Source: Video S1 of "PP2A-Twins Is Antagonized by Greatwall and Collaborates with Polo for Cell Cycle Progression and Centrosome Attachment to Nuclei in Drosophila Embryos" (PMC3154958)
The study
The authors use Drosophila genetics to examine how the mitotic kinases Polo and Greatwall, and genes that function with them, act in the early embryo, where nuclei divide rapidly and in near synchrony in a shared cytoplasm (syncytium) using products supplied by the mother.

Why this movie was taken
To follow live nuclear division in an embryo whose mother carried one copy of the null allele polo11 (polo11/+), and so supplied less Polo kinase. Its companion, Video S2, is a wild-type embryo. GFP-D-TACC (green) marks centrosomes and spindles; H2A-RFP (histone, red/orange) marks the nuclei and chromatin. Single panel, swept-field confocal microscope, 100X oil objective, one image every 45 s; 13 frames (about 12 distinct), so roughly 9 min. The frames shown have no printed clock or scale bar; image size in µm is not given. The exact nuclear cycle is not stated.

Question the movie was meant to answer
Where are the centrosomes relative to the nuclei over time in this embryo, and how does nuclear division proceed?

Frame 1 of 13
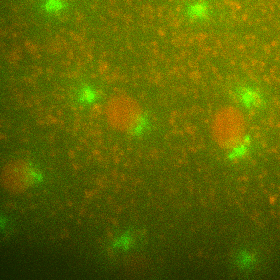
The early fly embryo is a single shared cytoplasm in which nuclei cycle between S phase and mitosis every several minutes, without cytokinesis, running on maternal proteins. Each nucleus normally carries two centrosomes held close to its envelope, a link that in other work depends on microtubules and dynein. The centrosomes separate to opposite sides, and once the envelope opens to microtubules they become the spindle poles. D-TACC, which works with the microtubule-stabilising protein Msps, marks centrosomes and their microtubules; H2A-RFP marks chromatin. Genetic work suggests that holding centrosomes on the envelope is the Polo function needing most kinase (PMC3154957), so halving the mother's *polo* dose tests that attachment.

The nuclei here are in interphase or early prophase: H2A-RFP fills smooth, round nuclei with no condensed chromosomes and no spindles. The centrosomes have already separated and recruited D-TACC. Both in-focus nuclei have one centrosome against the envelope and a partner whose centre sits about half a nuclear diameter away. The central pair is on opposite sides; the right-hand pair is only about 125° apart, so its separation may be unfinished. This suggests weakened attachment, though one optical section cannot settle it. Most centrosomes elsewhere lack a clear nucleus and may be free, but the lower-left one has faint, blurred chromatin beside it, so its nucleus is probably out of focus.

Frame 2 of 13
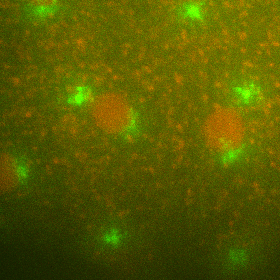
The nuclei are still in interphase or earliest prophase and have grown slightly. H2A-RFP remains smooth and uncondensed, while the central and right-hand nuclei look a little wider, probably because they are still importing proteins before mitosis, although a small focus change could add to this.

Centrosome attachment remains uneven. At the central nucleus, the outlying centrosome is slightly nearer the envelope, its D-TACC now spreading into lobes that almost reach it. At the right-hand nucleus, the upper centrosome sits farther from the nucleus while its partner stays close. With opposite changes in 45 s, this looks more like a loose, variable link than steady detachment; shifting microtubule forces or depth could explain it. Neighbouring nuclei and centrosomes also shift together, mostly by cytoplasmic flow or drift.

One centrosome that earlier seemed to lack a nucleus, at the field's upper edge, now has chromatin beside it, so it was probably not free.

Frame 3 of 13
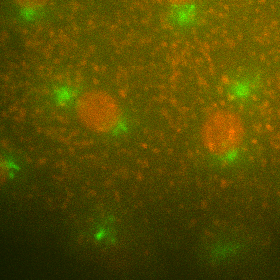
The nuclei are probably nearing or just entering prophase. H2A-RFP has become faintly mottled in both, as expected if chromatin is starting to compact, probably as Cdk1 activity rises. The right-hand nucleus also carries a few much brighter patches, but these match the size and added brightness of the granules in the surrounding cytoplasm, so they may be granules lying over or under it rather than compacting chromatin. Both nuclei have grown a little more and remain sharply bounded, so their envelopes are probably still largely intact.

Attachment stays lopsided. The right-hand nucleus's upper centrosome has moved farther out for a second interval, to about 0.6 of a nuclear diameter, while its partner hugs the envelope, so my "loose, variable link" reading now fits this nucleus less well than gradual separation. The central nucleus's outlying centrosome travels with it, keeping about the same gap, so some microtubule connection may persist, though shared flow could do the same. Chromatin now also borders the second centrosome at the upper edge, so that one was probably never free.

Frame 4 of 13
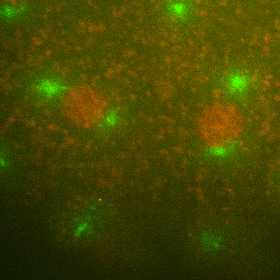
Both nuclei are now probably in prophase. H2A-RFP has become finely mottled throughout both, as expected when chromatin compacts inside a still-closed envelope, and the nuclei have nearly stopped growing. No separate chromosomes or spindle are visible yet.

The main centrosomes beside these nuclei carry about 25–40% more D-TACC than 45 s ago, as expected when pericentriolar material builds up before mitosis. This mainly restores what they carried at the start, so focus could account for part of it. In other work Polo builds the Cnn scaffold of the centrosome, whereas the TACC scaffold depends on Aurora A (PMC11804907), so D-TACC is not a direct readout of the reduced Polo. The right-hand nucleus's attached centrosome spreads D-TACC along the envelope, while the central nucleus's outlying one sends a pointed extension to its envelope, probably a microtubule bundle that still links them.

Neither gap has changed appreciably, so the gradual separation I inferred at the right-hand nucleus has paused. Instead its attached centrosome has moved around the envelope, widening the pair's angle from about 135° to nearly 160°, so this pair is still completing its migration to opposite sides.

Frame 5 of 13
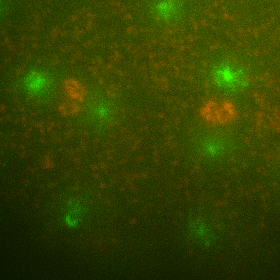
Both nuclei have passed from prophase into prometaphase almost together within 45 s. Their round, mottled H2A-RFP has given way to smaller clumps of condensed chromosomes. The loss of the sharp nuclear outline suggests that the envelope has opened, which in fly embryos begins near the centrosomes while membrane remains around the spindle.

The chromosomes now lie near the midpoint between each pair of centrosomes, in ragged bands roughly across the pole-to-pole axis. Pole separation has barely changed, so the pairing became more even mainly because the chromatin shrank and recentred. The new gap beside each formerly close centrosome therefore need not mean detachment. D-TACC splays from the right-hand nucleus's outlying centrosome toward its chromosomes, probably along microtubules, so this centrosome seems to be acting as a pole despite its earlier distance. Complete spindles are not visible in this section.

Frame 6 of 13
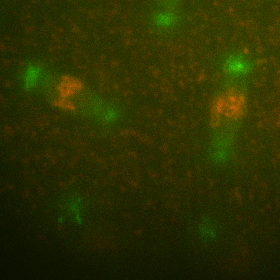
Both nuclei have now built recognisable bipolar spindles. D-TACC reaches from each pole toward the chromosomes as a faint, tapering haze, as expected if it is loading onto spindle microtubules with Msps. Pole-to-pole distance has grown by roughly a fifth in both, probably through outward sliding by motors such as kinesin-5 and microtubule growth, though spindle tilt could contribute. The centrosomes that sat away from their nuclei in interphase now serve as poles, so their loose attachment did not prevent capture.

Chromosome alignment is incomplete. The right-hand spindle's chromosomes form a ragged mass with one clump trailing toward the lower pole, and the central spindle's remain in two clumps, both masses slightly nearer the upper poles. This fits continuing prometaphase, with kinetochore attachments probably still being sorted.

At the lower left, a centrosome has changed from a D-TACC crescent into a rod and a separate dot, possibly fragmenting or merely turning through focus. Both this centrosome and its lower-right neighbour have blurred chromatin about half a spindle length away, so both are probably poles of spindles lying mostly out of focus.

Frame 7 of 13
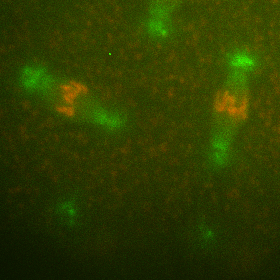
The spindles are filling out while the chromosomes continue to congress, so both nuclei are probably in late prometaphase or metaphase. D-TACC now extends farther from the poles toward the chromosomes, making the half-spindles clearer, as expected if more microtubules are gathering D-TACC and Msps. Pole separation has nearly levelled off, which suggests that outward and inward forces are approaching balance.

The central spindle's chromosomes have shifted to about midway between the poles, and the right-hand spindle's trailing clump has gone, leaving a more compact zigzag. Neither forms a flat metaphase plate, and no sister sets have separated. Some kinetochore attachments may still be being corrected, but tilt can make a plate look ragged, and the wild-type companion shows uneven plates at this stage too, so the raggedness need not reflect reduced Polo.

A broad D-TACC haze also extends from the upper-edge centrosome, probably part of a neighbouring spindle. The lower-left rod and dot have become one focus with faint haze, which weakens my fragmentation idea and favours turning or focus.

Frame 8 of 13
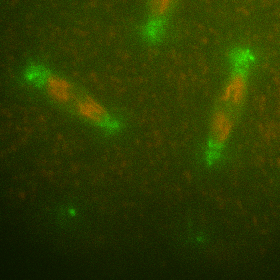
Both nuclei have entered anaphase within the same 45 s. Each chromosome mass has split into two H2A-RFP sets, so the checkpoint has been satisfied and APC/C has presumably triggered separase to cut cohesin.

The sets have moved well toward the poles while the spindles have lengthened only about a tenth or less, so this is mainly anaphase A, driven in other work by kinetochore microtubule shortening and poleward flux. In the right-hand spindle's upper set, arms trail toward the midzone, as expected when kinetochores lead. No lagging chromosomes or bridges are visible in this section, so the formerly distant centrosomes supported segregation.

Chromatin now lies beside the upper-edge pole, so that neighbour is probably dividing in near synchrony. The two lower centrosomes remain small, each still with only a faint blur of chromatin nearby, as expected for poles of spindles lying mostly out of focus.

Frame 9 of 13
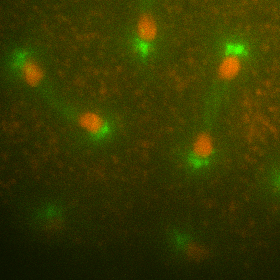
Both nuclei have reached telophase. Their sister chromosome sets have roughly doubled their separation and packed into compact, smooth ovals of H2A-RFP, around which envelopes are probably reforming as Cdk1 activity falls. The poles moved apart by about a fifth to a quarter, which accounts for roughly half of the added separation; the rest came from chromosomes closing on their poles. Spindle elongation (anaphase B) has therefore joined anaphase A as a major contributor. A faint D-TACC band still joins each sister pair, probably midzone microtubules, and no chromatin bridges or laggards are visible.

Every in-focus daughter now has a centrosome against it. This closeness reflects poleward travel and does not yet show that attachment is firm. D-TACC at the right-hand spindle's poles has broadened into bars or lobes, probably as centrosomes begin to split for the next cycle.

The chromatin near both lower centrosomes has become clearer and now borders them, as expected if these are poles of slightly out-of-focus spindles that have also reached telophase. The upper neighbour is in telophase too, so local synchrony holds.

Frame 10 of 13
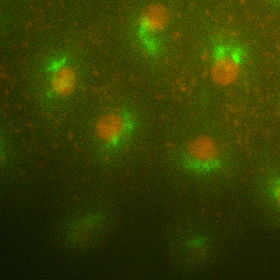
The daughter nuclei have left mitosis and entered the next interphase. Their H2A-RFP has become rounder, wider and dimmer, as expected when chromatin decondenses and new envelopes import protein. The D-TACC midzone bands have essentially disappeared, so the spindles have probably disassembled. The central sisters now lie about 15% closer together, perhaps because that scaffold no longer holds them apart, but the right-hand pair has hardly moved, so local flow or depth may explain it better.

Centrosomes are separating, which supports the splitting I suspected at telophase. The right-hand spindle's upper daughter now has two D-TACC foci on its envelope, its lower daughter has a wider bar, and the central spindle's lower daughter has two lobes. At the central pair's upper daughter, D-TACC also overlies the nucleus, so the partner of its visible outer centrosome may be passing over or under it.

The upper neighbour differs: D-TACC touches its envelope at one end but stretches outward to a second focus about half a nuclear diameter away. One sister centrosome may therefore be losing close contact as the pair separates, an early version of the uneven attachment seen before mitosis, although one section cannot exclude tilt.

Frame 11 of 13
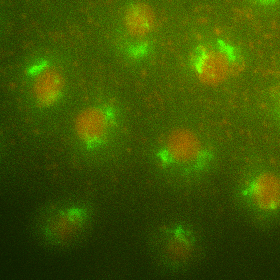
The daughter nuclei are growing in interphase while their centrosome pairs move apart around the envelopes, probably pushed by microtubule motors such as kinesin-5 and pulled by dynein. H2A-RFP fills nuclei nearly a fifth wider than 45 s ago. The right-hand spindle's lower daughter has resolved its single D-TACC bar into two flanking centrosomes; its upper daughter's pair has roughly doubled its angular spread to about 105°. The central spindle's lower daughter has widened its pair from about 70° to 115–120°.

Attachment differs between neighbours. Most separating centrosomes stay close to their envelopes, but the upper neighbour has lost its D-TACC bridge, leaving one centrosome with a gap of half a nuclear diameter below the nucleus. Its partner's D-TACC overlies the far half of the nucleus, so the bridge probably broke as the pair moved to opposite sides, and the pair's axis may be tilted in depth. Early loosening therefore remains possible but unproven. The central pair's upper daughter likewise has one centrosome outside and D-TACC lying over its far end.

Chromatin now clearly accompanies both lower D-TACC signals. The central sisters keep drawing together while the right-hand pair moves slightly apart, so spindle loss alone cannot explain the central pair's approach.

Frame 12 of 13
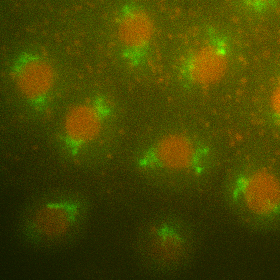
The daughter nuclei continue through interphase, importing protein and widening by about a sixth, while their centrosomes approach opposite sides, presumably driven by the same motors. The angle between partners has widened from roughly 120° to 150° around both lower daughters, but less around the right-hand pair's upper daughter. The central pair's upper daughter now shows D-TACC just outside both ends, so the signal that overlaid its nucleus was probably its second centrosome. The upper neighbour's overlying D-TACC has likewise emerged at its far edge, giving it a centrosome on each side.

Attachment remains variable. The gap at the upper neighbour's lower centrosome has shrunk by about 40% and its D-TACC now reaches the envelope, weakening my early-loosening idea there: the gap was reversible or a depth effect. At the right-hand pair's lower daughter, however, one bright D-TACC focus sits farther out with a fainter bridge to the envelope, perhaps a microtubule link under tension.

D-TACC has become more branched, probably spread along astral microtubules, and dimmer around the upper daughters but little changed around the lower ones, so focus may contribute. Both sister pairs have moved apart by 10–15%, so the central pair's earlier approach was temporary; astral repulsion could be spacing them.

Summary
The early embryo divides its nuclei in shared cytoplasm on maternal supplies. Centrosomes build the spindles, and common cytoplasmic signals, chiefly Cdk1 and APC/C in other work, keep neighbours in step.

From 0 to about 2:15, two in-focus nuclei grew through late interphase into prophase, each with one centrosome close and one about half a nuclear diameter away; the right-hand pair was still moving to opposite sides. D-TACC dipped and recovered, with no consistent net rise. By 3:00 both nuclei had condensed chromosomes between their centrosomes. Bipolar spindles were visible by 3:45 and fuller by 4:30. Sister chromosomes had separated by 5:15, mainly through anaphase A.

By 6:00 spindle elongation had added about half of the further separation, and compact telophase nuclei had centrosomes against them and a faint D-TACC midzone. By 6:45 the nuclei were decondensing and centrosomes splitting. From 7:30 to 8:15 the nuclei swelled while centrosome pairs moved toward opposite sides. One division was therefore completed, and the next interphase began, within about 8 min.

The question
The movie answers this partly. Before mitosis (frames 1–4), each in-focus nucleus had one centrosome close (gap 0.1–0.2 nuclear diameters) and another at about 0.4–0.6, travelling with its nucleus. In the wild-type companion, before chromatin condensed, the eight centrosomes of four nuclei lay within about 0.35, so these distant centrosomes were unusually far out. Both still became poles (frames 5–7), and chromosomes separated without visible bridges or laggards (frames 8–9). From mottled prophase through anaphase to telophase, both embryos took the same number of 45 s steps. After division, centrosomes lay beside their nuclei (frame 9) and mostly stayed close. One had a bridged gap (frame 12), and another's gap narrowed (frames 11–12). The movie therefore shows looser positioning but no confirmed lasting detachment or delay. In other work polo mutations are recessive, and detachment is prominent when reduced Polo is combined with overactive Greatwall (PMC3154957). Two nuclei in one embryo, in single sections, cannot attribute the gaps to reduced Polo.

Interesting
1. In both pre-mitotic nuclei, the distant centrosome carried as much or more D-TACC than its partner (frames 1 and 4). Mother and daughter centrosomes might differ in attachment or maturation. I have low confidence: both gaps were on the same side, so tilt or flow could contribute, and one wild-type pair differed about as much with both centrosomes close. Three-dimensional imaging with a centriole-age marker, in both genotypes, would test this.

2. Chromosomes formed no flat plate 45 s before both spindles were in anaphase (frames 7–8). The wild-type companion also showed uneven plates one frame before anaphase, so this is probably normal here rather than a Polo effect. Alignment may finish very quickly, or anaphase may tolerate an uneven plate. I am confident of the timing but not of the cause. Imaging kinetochores and a checkpoint protein every few seconds would separate these.

3. D-TACC looked mostly compact before mitosis but branched after it (frames 4 and 12). Pericentriolar material may be pulled apart by astral microtubules as it disassembles. I am moderately sure of the change, less sure of the mechanism, and the wild-type companion ends too early to compare. Co-imaging Cnn, centrioles and microtubules, with brief microtubule depolymerisation, would test it.

